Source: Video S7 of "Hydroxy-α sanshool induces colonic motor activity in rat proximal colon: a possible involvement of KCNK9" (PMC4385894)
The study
The authors mount isolated segments of rat proximal colon in an organ bath, record intraluminal pressure and video, and compare the movements seen with several compounds that act on two-pore domain potassium (KCNK) channels or TRP channels.

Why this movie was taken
It is the lidocaine recording. Lidocaine is used here as a nonselective KCNK channel blocker; it also blocks voltage-gated sodium channels. A 2-3 cm segment from a male Sprague-Dawley rat lies in warm Krebs solution (34-35 °C), tied at its oral and aboral ends to an input and an output port, with luminal pressure loaded to about 4 cmH2O. Drugs are added to the bath, on the serosal side. It is an ordinary colour video of one segment, with no fluorescent marker. Printed labels read "Pre" (before drug) and "Lidocaine 1 mM". Which end is oral is not marked; no clock or scale bar is visible in the frames supplied, and the playback speed is not stated.

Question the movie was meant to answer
Does the segment's movement differ between the period before lidocaine and the period with it, and if so in rate, strength, extent and direction of travel?

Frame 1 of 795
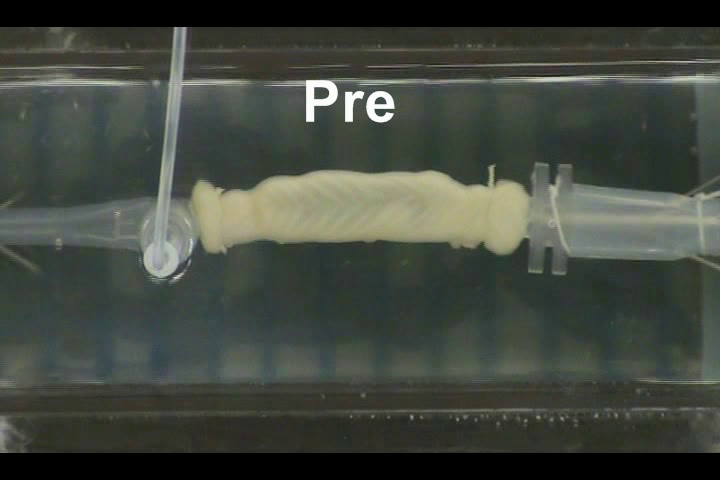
This isolated tube of rat proximal colon is a self-contained motor system. Circular smooth muscle narrows it and longitudinal muscle shortens it. In colon generally, interstitial cells of Cajal pace the electrically coupled muscle, while myenteric neurons between the two layers, which survive removal from the body, respond to wall stretch by coordinating excitation and inhibition into travelling contractions. The light filling pressure supplies that stretch here.

KCNK channels leak potassium outward and help hold muscle, pacemaker cells and neurons at negative resting potentials. Blocking them with lidocaine should depolarize these cells and favour contraction, but lidocaine's sodium channel block should also silence nerve conduction. The movie therefore tests whether movement that remains or appears could run without normal neural control, though video alone cannot assign it to one channel.

Before drug, the wall is distended and fairly relaxed: the middle of the segment is broad, with nearly parallel edges and no deep constriction ring. Oblique mucosal folds, typical of rat proximal colon, show through the thin, stretched wall as a herringbone. The narrower necks beside both ties are probably held in by the ligatures rather than actively contracted. One frame cannot show whether the segment is quiescent or between contractions.

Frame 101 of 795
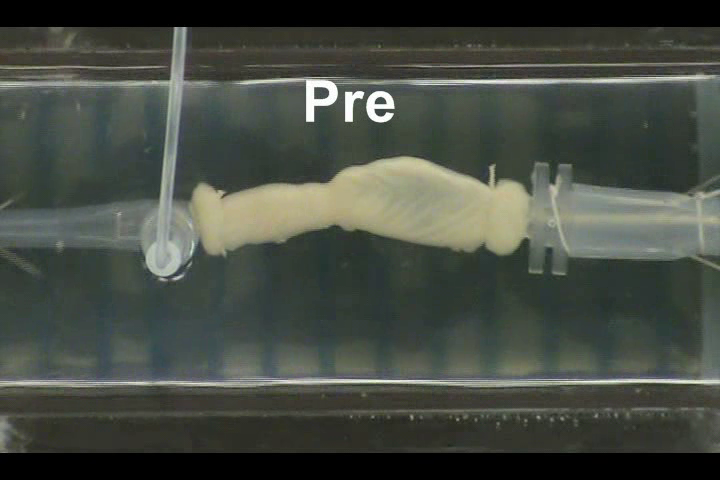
A contraction of the circular muscle is travelling along the undrugged colon, starting at the end tied beside the upright tube and reaching about mid-segment. The narrowed zone lengthens steadily as its front advances, covering about a quarter of the segment. The muscle behind stays much narrower than before, so this is a broad contraction rather than an isolated ring. The contracted wall becomes thicker and opaque, hiding the mucosal folds.

Smaller ripples ride on it. Behind the front, shallow dips form near the starting tie about 40 frames apart, and the bulge between them runs forward until it catches the front. A similar dip crosses the distended wall ahead, also toward the far tie. In rat proximal colon such ripples are known to be superimposed on long contractions (PMC3618275), so a faster rhythm, probably set by pacemaker cells, is already active before any drug.

Ahead of the front, the wall bulges and the herringbone stays visible, so that muscle is still yielding, probably to displaced fluid. Descending inhibitory neurons may help it relax, but passive filling would look similar. With the oral end unmarked, the direction cannot be called oral or aboral.

The neck at the starting end, which I attributed to the ligature, was probably partly the beginning of this contraction.

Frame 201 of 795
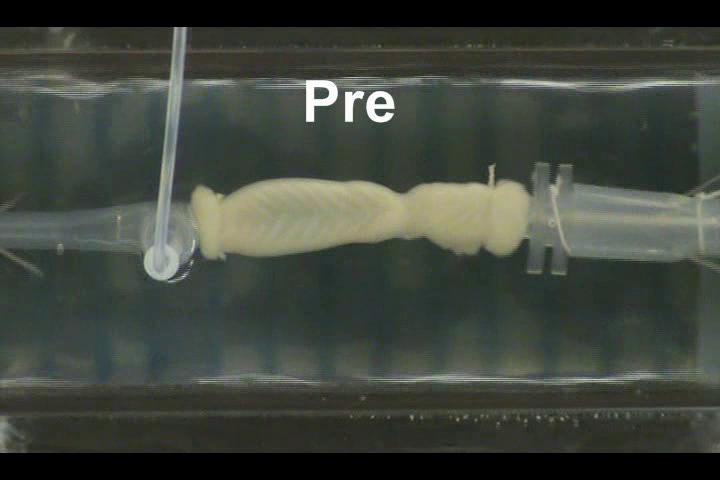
The contraction keeps moving toward the far tie, but the muscle behind it now lets go, so a travelling relaxation follows the travelling contraction. The starting half stays narrow at first, crossed by two more shallow ripples about 40 frames apart that travel the same way as the main wave. It then widens from about the middle of the interval. Its herringbone returns as the wall thins and refills, probably under the loading pressure.

The active zone shortens to a tight ring about two-thirds along, having advanced at much the same pace as before, about a quarter of the segment. Beyond it, another ripple crosses the bulge, which then collapses; the wall turns opaque and hides its folds, so the far end is probably contracting too, though loss of fluid would also slacken it. The video cannot show whether contents left through the port or slipped back through the ring.

Orderly contraction then relaxation fits myenteric coordination, but muscle repolarizing after a propagated depolarization could look similar. The fast ripples and the slow wave coexist here, so the colon has two rhythms before drug.

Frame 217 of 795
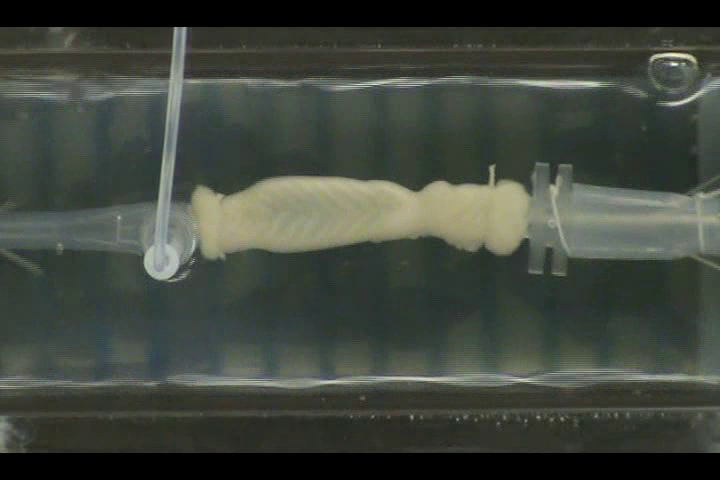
The constriction keeps creeping toward the far tie, covering only about a fifteenth of the segment's length, while the muscle just behind it goes on relaxing. The narrowed shoulder behind the ring fills out and the herringbone reaches closer to it, so relaxation is moving along the colon. The ring stays about as narrow as before, so it still holds circular muscle tone.

At the starting end the muscle has begun to tighten again. The wall nearest that tie loses roughly a tenth of its width and turns opaque, although it had only just refilled. This is probably the next contraction or ripple beginning, before any drug has been added.

Beyond the ring, the wall remains opaque and is crowded into a shorter length, puckering into a small knob. That fits active contraction, but slack wall pushed along by the refilling side would look similar. Some of the ring's shift may thus be displacement of tissue rather than propagation.

The "Pre" label disappears partway through without any break in the movement. Nothing here can be credited to lidocaine.

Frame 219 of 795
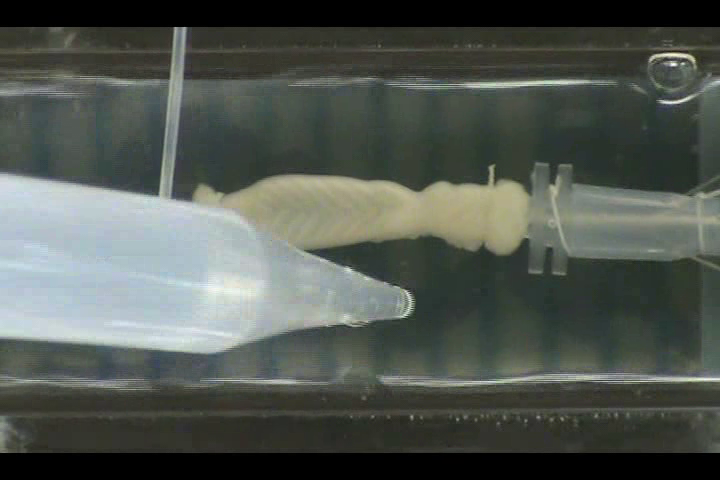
The colon has not visibly changed over these two frames. The constriction still sits about two-thirds along, the refilled muscle behind it keeps its width and herringbone, and the far end stays puckered and opaque. The starting end is now hidden behind a large pipette, so its narrowing there is not contraction.

The pipette, its tip beside mid-segment, is probably delivering lidocaine to the bath, though no release is visible and no drug label has appeared. If so, the drug meets tissue in mid-cycle, with one stretch already relaxed and another still contracted. The ring's next movements could simply finish the predrug wave.

From the serosal side, lidocaine would have to diffuse through the longitudinal muscle to the myenteric plexus, then into the circular muscle, so its effects need not begin everywhere at once. Stirring or touching the bath could also stimulate the wall mechanically, making the first movements after addition weak evidence of drug action.

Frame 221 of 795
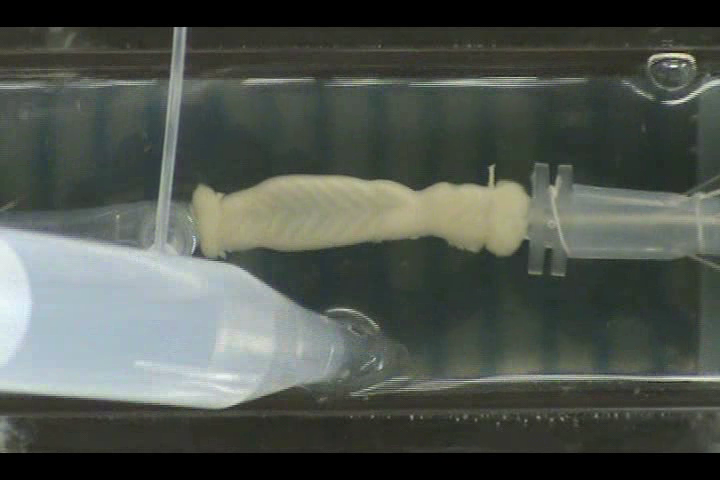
The colon holds its state over these two frames: the ring about two-thirds along keeps its calibre, the refilled muscle behind it still shows its herringbone, and the far end remains puckered and opaque. With the pipette moved aside, the starting end comes back into view and is only about four-fifths as wide as the refilled part. Its apparent narrowing behind the pipette was concealment, but the muscle beside the tie really is tighter and more opaque than when it had just refilled. That narrowing had begun before the pipette arrived, so it is probably the next contraction or ripple starting on its own.

The pipette tip now dents the bath surface to one side of the colon, without visibly touching it, so direct poking of the wall is less of a concern. Lidocaine is probably being added here, though no release is visible. From there it would have to mix through the Krebs before reaching the serosa, so an otherwise unchanged colon says nothing yet about whether its muscle or nerves are sensitive to the drug.

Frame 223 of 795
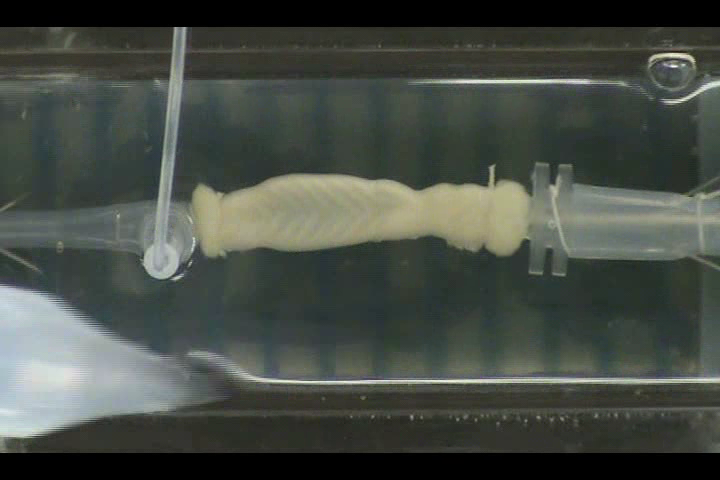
The colon still has not visibly responded: the ring about two-thirds along keeps its calibre, the muscle behind it stays relaxed with its herringbone showing, and the opaque far end stays puckered. The circular muscle at the ring is therefore holding its contraction while the neighbouring stretch remains relaxed, just as before the pipette arrived.

The pipette tip has swept to the bath's edge near the starting end, either spreading lidocaine along the bath or being withdrawn; no release is visible. A hand movement this large between two supplied frames suggests that little time has passed. Smooth muscle contracts and relaxes slowly, and drug would still have to mix and diffuse into the wall, so this stillness is probably just too short a look. It shows neither that the wave has stalled nor that lidocaine has blocked nerves or depolarized muscle. It does show that moving the pipette through the bath provoked no immediate contraction.

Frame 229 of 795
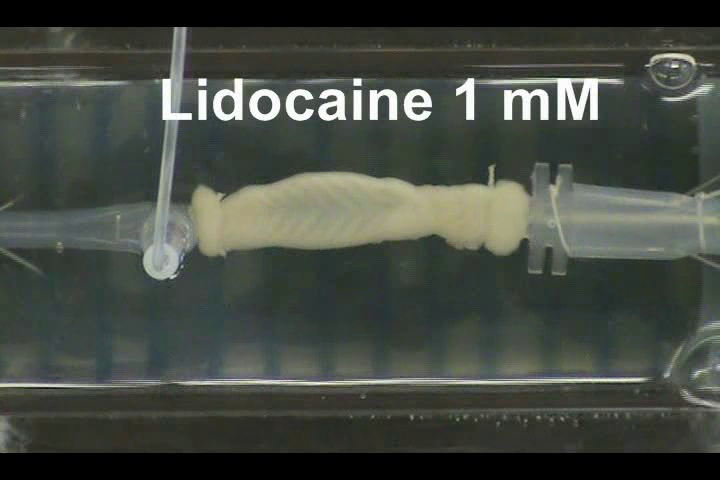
The predrug wave is still finishing as the lidocaine label appears. The constriction creeps a little further toward the far tie, and the muscle just behind it relaxes, so the refilled stretch extends slightly. The indentation also becomes less sharp: the small swelling just beyond it flattens, and the narrow zone merges into the puckered far end. The ring is therefore loosening slightly as it reaches that end, though refilling wall pushing the slack tissue along would look similar.

This creep shows that the earlier stillness was only too short a look, not a stalled wave. It is already under way before the label appears and continues in the same direction, so it is poor evidence of drug action. The label marks the drug period, not the concentration inside the wall.

At the starting end the shallow narrowing that began before the pipette has spread along the first fifth or so of the segment, where the wall is opaque and about a sixth narrower than when freshly refilled. A new contraction or ripple is thus already forming there. Because it started without the drug, what follows cannot simply be called a response to lidocaine.

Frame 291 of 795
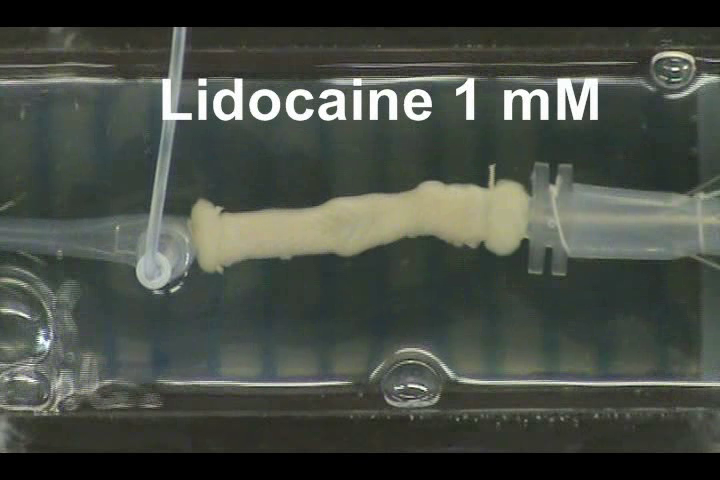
A new contraction is running through the colon under the lidocaine label, again starting beside the tie near the upright tube and moving toward the far tie. The circular muscle first tightens at that end, where narrowing was already developing, and a second shallow indentation soon forms near mid-segment. Both constrictions and the bulges between them shift toward the far end.

Unlike the predrug wave, this one leaves no distended stretch ahead of it. In the second half of the interval the whole tube narrows, its average width falling by about a fifth. By the end the starting half is a narrow, opaque tube, only a small mid-segment patch keeps a faint herringbone, and the old ring near the far end, which had rounded out, is pinched again as the second constriction arrives. Circular muscle along most of the segment has probably contracted together, though fluid leaving through a port would also narrow it.

If lidocaine has already silenced nerve conduction, electrically coupled muscle or pacemaker cells could be carrying the wave. However, drug may not yet have reached the plexus, and the contraction's onset predates the label. The second constriction resembles the predrug ripples, so it is no clear lidocaine effect.

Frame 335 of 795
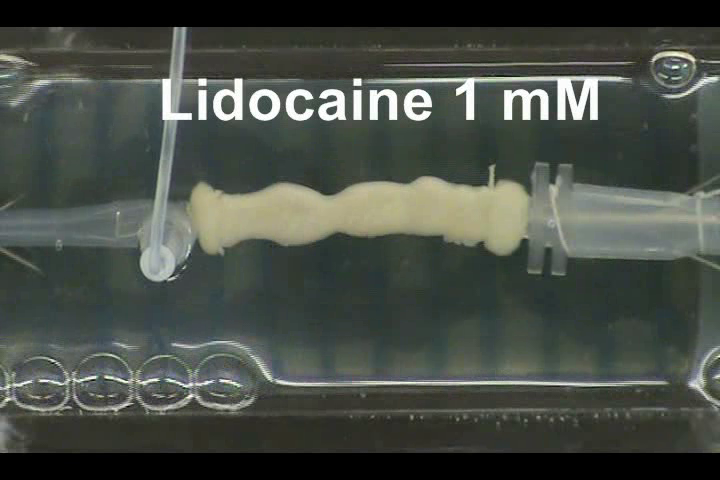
The contraction sharpens into a discrete ring that creeps toward the far tie. The narrow starting half first extends through mid-segment, closing the last herringbone patch. A shallow constriction then appears about a third of the way along, deepens, and moves steadily to about two-fifths. Behind it the circular muscle yields and the wall rounds into a bulge, while shallower ripples ahead merge into a smoother swelling. By the end the wall beside the starting tie has narrowed again, perhaps the next contraction beginning.

Contraction followed by relaxation thus continues in the same direction, but relaxation is incomplete: the bulge stays narrower than the refilled predrug wall and almost no folds show through. Background muscle tone has probably risen. Depolarization through KCNK block could do this, as could lidocaine silencing inhibitory neurons; in rat colon, blocking nerve conduction is known to release muscle from continuous inhibition. This may still be one unfinished cycle, so a lasting drug effect is not yet established.

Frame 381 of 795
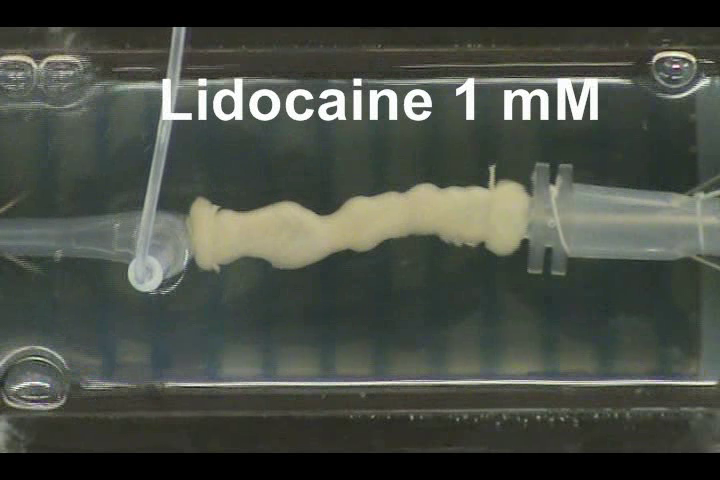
The drugged colon now produces ring contractions in regular succession. The narrowing beside the starting tie, which I suggested was the next contraction, does become one: its circular muscle tightens, then the wall nearest the tie relaxes and the constriction moves to about two-fifths along, close to where the previous ring stood. A new neck is already forming behind it. The bulge behind the ring is fuller than before and shows a faint shadow of folds.

One repeat takes roughly 40 frames. That is close to the spacing of the ripples that rode on the predrug wave, so the fast rhythm has not clearly changed. What has changed is that the rings are now deeper than those ripples and stand alone, without the slow broad wave. Nerve block probably uncovers a pacemaker rhythm that was already there; KCNK block could add excitability.

In the far half, dips appear about three-quarters along slightly before they reach mid-segment. This is a first, weak hint that some contractions there travel back toward the starting tie.

The starting end also swings sideways, perhaps through uneven contraction. The mostly opaque, narrow wall strengthens the case for raised tone.

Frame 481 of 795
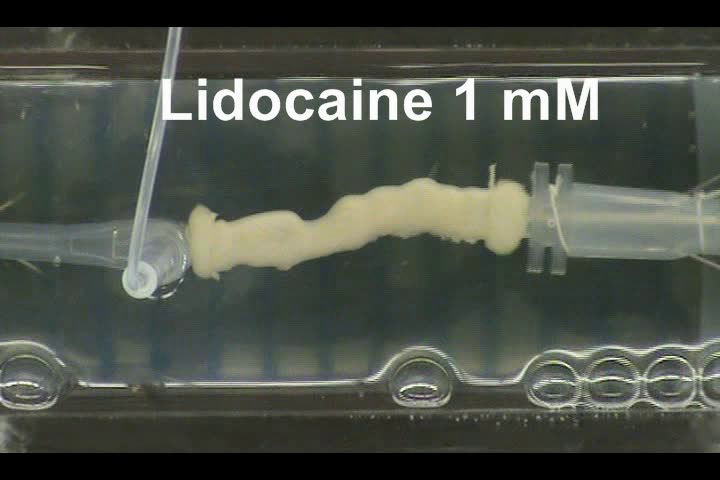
The drugged colon has settled into repeated ring contractions, and none grows into a broad wave like the predrug one. Contractions now run from both ends. In the starting half, a bulge forms near the tie, a neck about two-fifths along deepens, and each ring moves toward the far tie, with about 35-40 frames between them. In the far half, swellings and the dips between them form about two-thirds along and move back toward the starting tie, about 30 frames apart. The two sets meet just short of mid-segment. Simple shuttling of fluid should not produce this steady backward progression, so a second pacing site near the far end is the better reading. In rat proximal colon, ripples are known to travel in either or both directions (PMC3618275).

Near the starting tie the bulges briefly fill almost to the predrug refilled width and show faint folds, so that muscle can still relax. The tube as a whole nevertheless stays about a fifth narrower than before drug, so tone appears sustained elsewhere.

Pacemaker-driven muscle freed from neural inhibition is the likeliest explanation, though KCNK block could contribute. The segment sways without obvious end-to-end shortening.

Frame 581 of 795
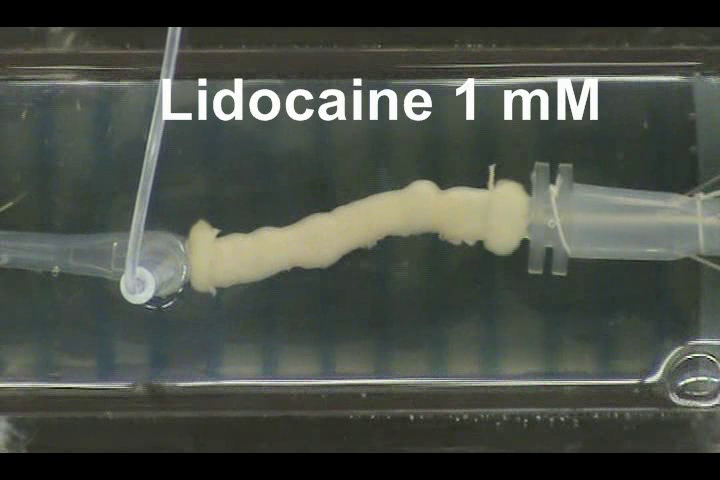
The drugged colon keeps contracting from both ends, and the beat has quickened to about 27 frames in each half. In the starting half, necks form near the tie and move toward the far tie. In the far half, a swelling and the narrowing behind it travel the opposite way, from about three-quarters along back toward mid-segment. The two trains meet just short of mid-segment in nearly the same phase each time, so the narrowing seen there is a meeting point rather than one constriction on its way to the far tie. Two pacing regions close enough in rate to lock together would do this.

Toward the end the ripples become shallower, and the starting half is a fairly even tube with only low scallops. A small swelling about three-quarters along persists, so part of it is probably a bend, but it also grows and shrinks with the far-half beat.

The wall stays narrow and opaque, so the circular muscle has not simply relaxed as its ripples shrink. Sustained depolarization could hold tone while leaving less room for phasic contraction; lidocaine directly depressing the muscle could also contribute. Fluid lost through the ports would narrow the tube too.

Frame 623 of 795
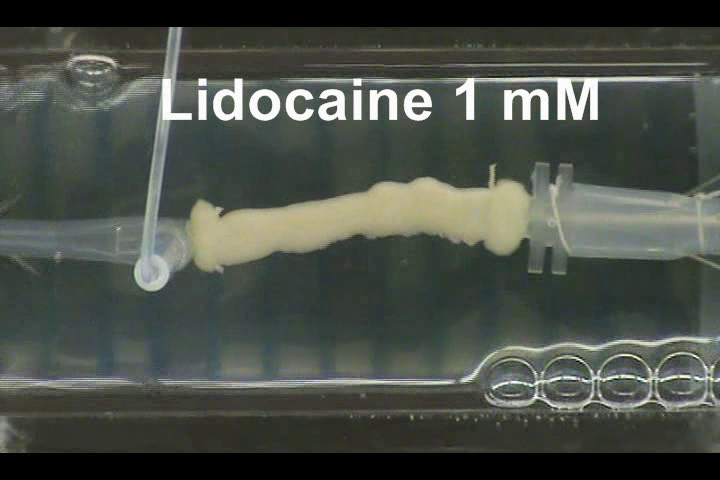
The drugged colon keeps generating ripples, so the flattening I described was not the start of arrest, although they remain shallower than earlier. In the starting half a neck forms about a third of the way along and shifts toward the far tie, about every 24 frames. In the far half, a swelling forms near three-quarters along and moves back to just short of mid-segment, where it meets the neck coming from the other side. The same pair of movements begins again before the interval ends.

The starting half has therefore sped up a little further, while the far half still takes about 28 frames, so the two pacing regions are no longer quite matched. This is a real quickening: the longer spacing I gave earlier fits the slower necks seen then.

The wall stays narrow and opaque, so tone persists between partial relaxations. Pacemaker-driven muscle still explains regular, weak, two-way ripples best, because a single descending nerve pathway would be expected to drive them one way. The swelling near three-quarters merges into a broader one as the far-half wave passes, so it is not simply the fixed fold I suggested.

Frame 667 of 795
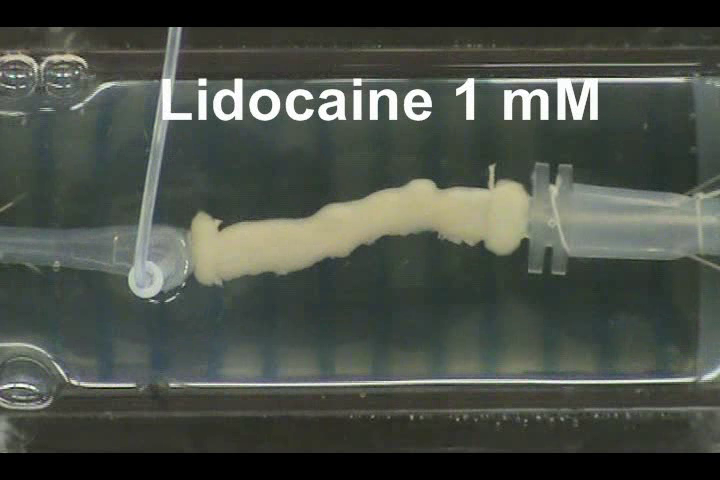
The drugged colon now repeats one small contraction with clear regularity in its starting half, as expected if pacemaker cells are timing the circular muscle. A shallow neck forms about a third of the way from the starting tie, moves to about two-fifths, then fades as the wall behind becomes smoother and slightly fuller. The same sequence comes round again about 24 frames later, and both times the neck shifts toward the far tie. The swelling ahead of it arrives from the opposite direction, having run back from about three-quarters along, so the two movements meet rather than one pushing the other.

This beat is clearly faster than the roughly 40 frames seen soon after the drug label. Gradual drug entry, depolarization or release from inhibition could each quicken a pacemaker.

The necks barely indent the wall, which stays narrow and opaque with no herringbone, so tone continues between beats. No broad predrug-type wave returns, consistent with lost neural coordination but not proof of it. The starting end's sway recurs about every 28 frames, in step with the far-half contractions rather than the necks, so muscle near the far end probably helps bend the tube.

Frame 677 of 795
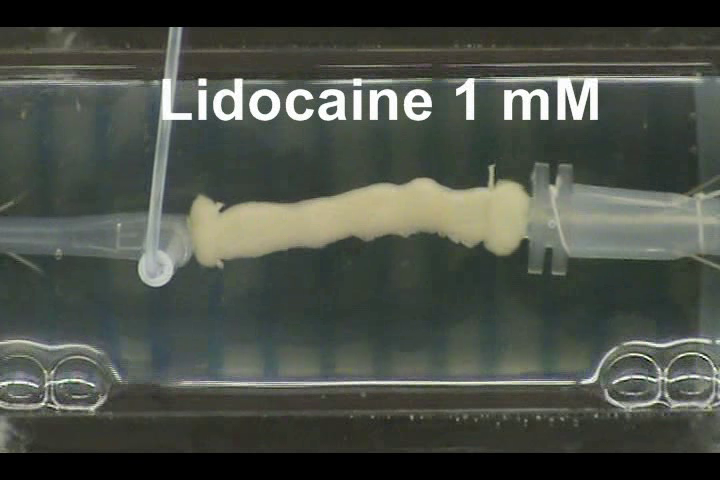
The drugged colon runs through roughly half of one small contraction cycle. The circular muscle lets the neck in the starting half open, and its step-like indentation smooths out within a few frames. The wall beside the starting tie then rounds into a low bulge, and a much fainter dip forms ahead of it, close to where the old neck stood. That is probably the next contraction beginning, which fits the cycle of about 25 frames and a fixed pacing site, but this view is too short to show it travelling.

The bulge gains little or no width and shows no clear herringbone, so the muscle eases only slightly against its sustained tone. Meanwhile the starting end swings and straightens the tube. Unbending could account for some of the smoothing on that side, so the loss of the neck need not be relaxation alone.

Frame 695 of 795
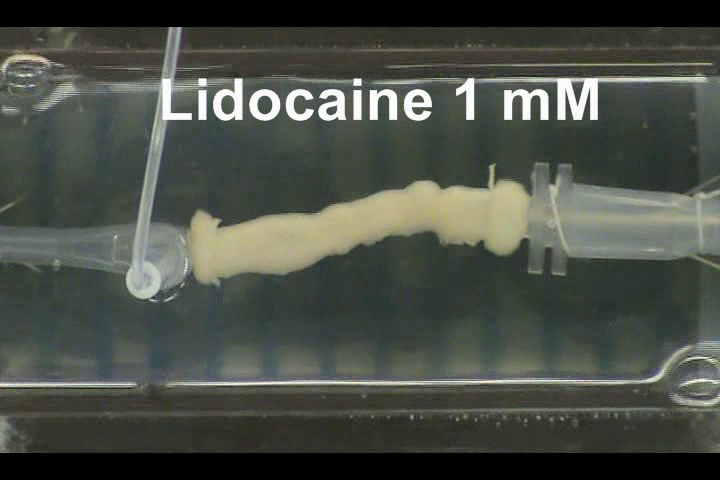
The faint dip I suspected does become the next small contraction. Circular muscle a little under a third of the way from the starting tie tightens, and the neck deepens as it creeps to nearly two-fifths along. It forms while the starting end is almost still, so bending cannot account for it; its last advance and its step-like look do coincide with the end swinging back. The timing fits a cycle of roughly 25 frames, with pacemaker-driven muscle the likeliest source.

Ahead of the neck, a smooth swelling first builds just past mid-segment, then breaks into scallops. Its nearest part slides back toward the neck while the far half narrows from about three-quarters along, leaving a knob there. Muscle in the far half is therefore probably contracting in its own, oppositely travelling ripple, and the neck stops where the two meet.

Behind the neck, the wall rounds out and a faint shadow appears in it, perhaps slight thinning, but no herringbone returns. Tone thus persists, and each ripple remains weak and local compared with the predrug wave.

